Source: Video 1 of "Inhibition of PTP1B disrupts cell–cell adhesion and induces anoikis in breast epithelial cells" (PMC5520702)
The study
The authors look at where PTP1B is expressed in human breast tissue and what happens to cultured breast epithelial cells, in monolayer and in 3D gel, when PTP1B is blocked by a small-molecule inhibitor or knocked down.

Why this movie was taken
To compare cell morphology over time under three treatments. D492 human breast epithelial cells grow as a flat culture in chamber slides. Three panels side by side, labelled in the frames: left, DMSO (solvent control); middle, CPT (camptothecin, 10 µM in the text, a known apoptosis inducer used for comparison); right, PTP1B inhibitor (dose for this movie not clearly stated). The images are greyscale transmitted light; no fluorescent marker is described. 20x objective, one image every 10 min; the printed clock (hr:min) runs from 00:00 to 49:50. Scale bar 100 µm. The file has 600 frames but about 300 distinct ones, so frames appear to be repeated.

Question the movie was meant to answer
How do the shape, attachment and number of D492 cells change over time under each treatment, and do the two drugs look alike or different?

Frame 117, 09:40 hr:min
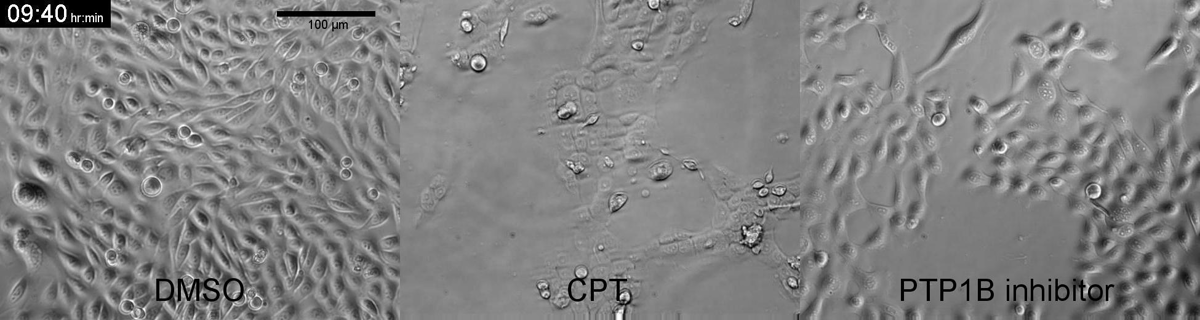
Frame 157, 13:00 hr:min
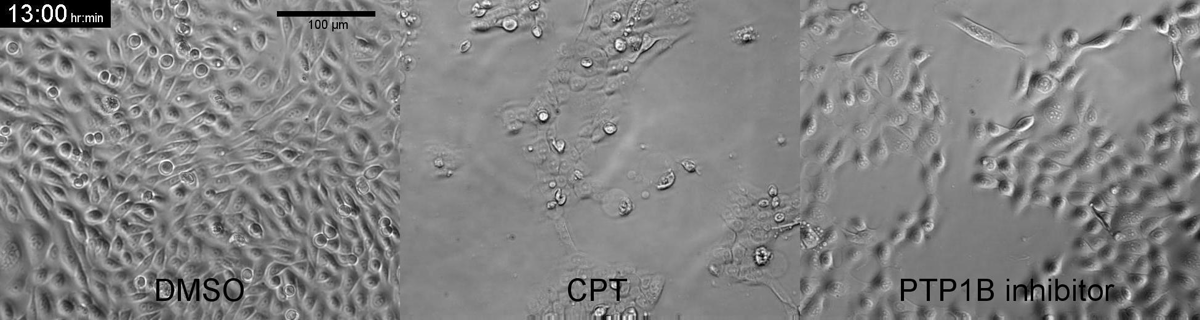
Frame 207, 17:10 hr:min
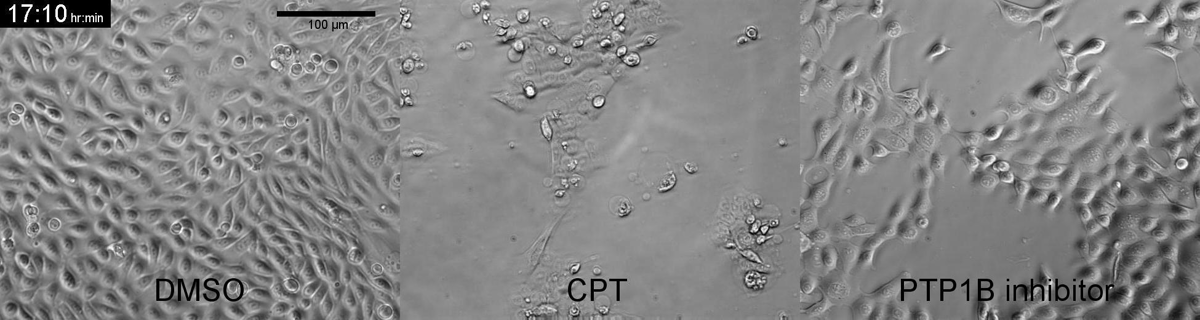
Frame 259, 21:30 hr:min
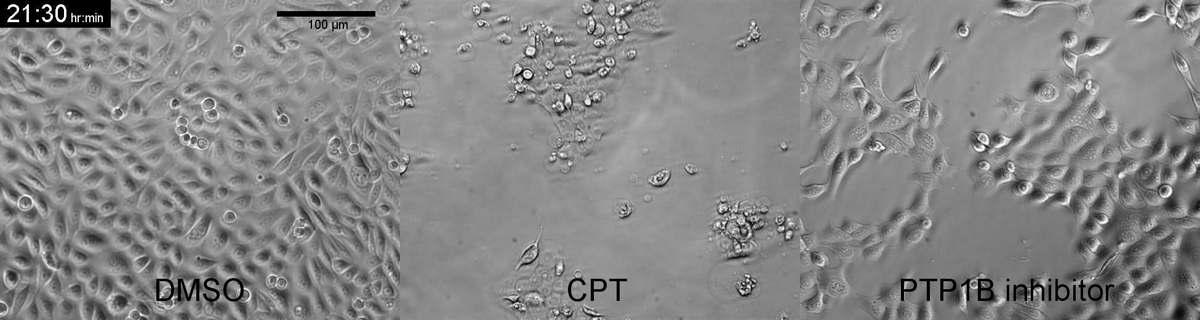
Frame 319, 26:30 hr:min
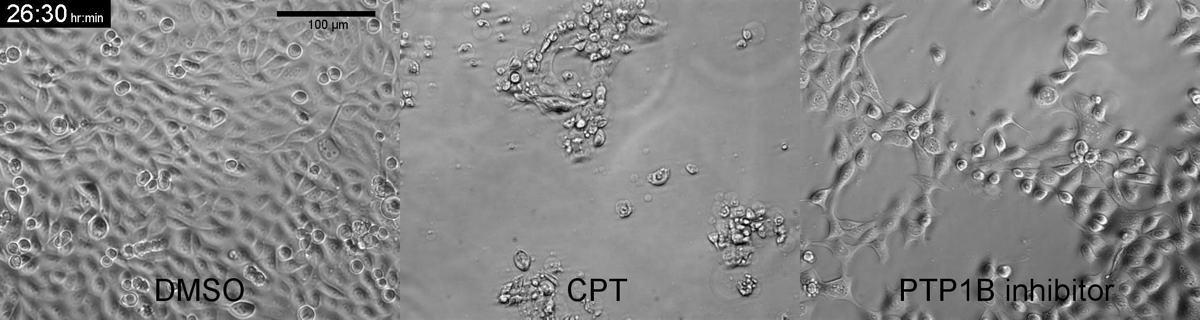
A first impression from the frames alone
The free edge under PTP1B inhibitor contracts and dies early instead of making leader cells. Seen: from about 11:20 cells along the gap border become a row of compact, refractile bodies while cells inside the sheet stay flat. The gap is not filled, and several early blebbing cells (17:35 to 22:45) are at the tip or an edge, while the dense interior stays mostly spread until later. Established: epithelial cells beside free space usually spread and migrate. Inference: blocked adhesion turnover or Src-dependent protrusion may prevent edge spreading, and neighbour contacts may supply survival signals, making killing depend on local density.

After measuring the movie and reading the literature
Drug-treated cell sheet rounds at one edge
With the phosphatase PTP1B blocked, one of three breast-cell sheets in a single field clearly rounded up along its free border hours before its inside, but cell death did not start preferentially at the edge (8 of 18 death episodes lay in the outer half).

The first reader saw a cell sheet under PTP1B inhibitor whose free border rounds and dies early while its interior stays flat. Two tests that the claim needs cannot be run: there is no second field, and DMSO has no edge left after 9 h. The test of edge death that could be run came out against the claim.

Edge rounding is real in one of three sheets. In the larger sheet, bright texture near the border is 1.48-1.63 times that of the interior at 14-20 h, and the excess is gone by 26-30 h as interior cells round too; three mask thresholds and two measures agree. By eye, a row of compact, refractile cells lines the gap. A ratio of 1.29 also occurs at 3-6 h, so the onset is not sharp. The right sheet shows no gradient and the left a weak, earlier one. A first peak count pointed the other way, though its edge bin was mostly halo. The strong phase follows the opening of the bridge between left and right sheets at 8:45-11:20. Gaps shrank for 5 h, then reopened and grew, whereas DMSO filled its field by 9 h.

Early edge death is not confirmed. Of 18 blebbing episodes at 13-31 h, 8 lay in the outer half of cells and 4 of the first eight did; median distance was 35 against 29 px by chance (p = 0.81), and neighbour number was average. The sample is unblinded, counts a multi-cell tip cluster once, omits at least one border candidate and would often miss a modest bias (62% power). About seven rounded cells lined the lower border at frame 339, one blebbing, and about seven at frame 383; they were not tracked individually. Two cells deep in the sheet blebbed by 25-26 h. Protrusive edge cells exist, uncounted.

The likely cause, untested here, is general loss of adhesion and spreading, exposed first at a torn border. The authors report weak attachment and lost FAK, E-cadherin and F-actin, and that treated cells round and fail to form a confluent monolayer, using stills from this movie (Fig 2c). The nearest outside paper opened, on PTP1B-null cells, ties the enzyme to restraint of contractility and to edge adhesions (PMC4728310). Survival through neighbour contacts has no support here.

What is left is small: in one sheet, rounding was edge-led and the annotated deaths were not. The parts of the paper read do not mention it and searches found no direct match. The 3D movie cannot test it. Several fields with defined gaps, an adhesion marker and a death dye would settle it.

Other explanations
1. Blocked Src-dependent protrusion at the edge (the reader's idea), 0.15. For: gap not filled; Src Y529 phosphorylation rises in the paper. Against: some edge cells protrude; gaps shrank for 5 h; interior cells round later without an edge. Untested here.
2. Contact-dependent survival (killing depends on density), 0.08. Against: 8 of 18 episodes in the outer half, p = 0.81, neighbour percentile 0.48. Not excluded for a modest effect: one field, unblinded, tip cluster counted once.
3. Local heterogeneity or optics, 0.2. For: the larger-sheet interior holds unusually flat, large cells; its value fell from 7.7 to 6.0 while the edge rose from 8.3 to 14.4; the right sheet shows nothing; shading varies across the field; ratio already 1.29 at 3-6 h. Against: the edge rise alone is large and seen by eye.
4. Ordinary edge behaviour of D492, about 0.02. DMSO edge/interior was 1.14 falling to 0.85 over 0-6 h; no DMSO edge remains after 9 h, so an age-matched comparison is impossible.

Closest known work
Nearest outside paper opened: PMC4728310 (passages). PTP1B-null cells fail to repress RhoA-myosin contractility and cannot assemble peripheral adhesions and lamellipodia. Same molecule and same predicted defect at protruding edges; differs in being single cells spreading on matrix, by knockout, with no sheet and no death. Left as new: only that in one sheet the border rounded before the interior.
PMC5520702 (opened, source): same movie; reports rounding, detachment and failure to reach confluence; no edge map.
PMC4669778 (opened, passages): detached human mammary cells die mainly by non-apoptotic routes; only loosely related.
PMC10165398 (abstract in search only): partial loss of substrate adhesion triggers actomyosin-dependent rounding and further adhesion loss; no PTP1B in the abstract.
PMC2864199 (abstract only): cell contacts give a HEK293 subpopulation anoikis resistance through E-cadherin; the contact-survival idea exists, but the episodes annotated here do not support it.

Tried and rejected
Counting thresholded bright peaks within 16 px of the mask edge against deeper than 25 px gave more peaks inside at all times, which goes against edge rounding; not used as the test because the mask outline runs several px outside the cells, so that bin is mostly halo. Distance bins beyond it were used instead. Automated bleb detection mixed dividing, moving and dying cells and served only to find candidates; 18 episodes were then picked by eye from checks, unblinded. Lower-gap area is noisy because neighbouring gaps merge (15,086 px at 14 h). DMSO cells move strongly through the field, so its closure rests on frames as well as area.

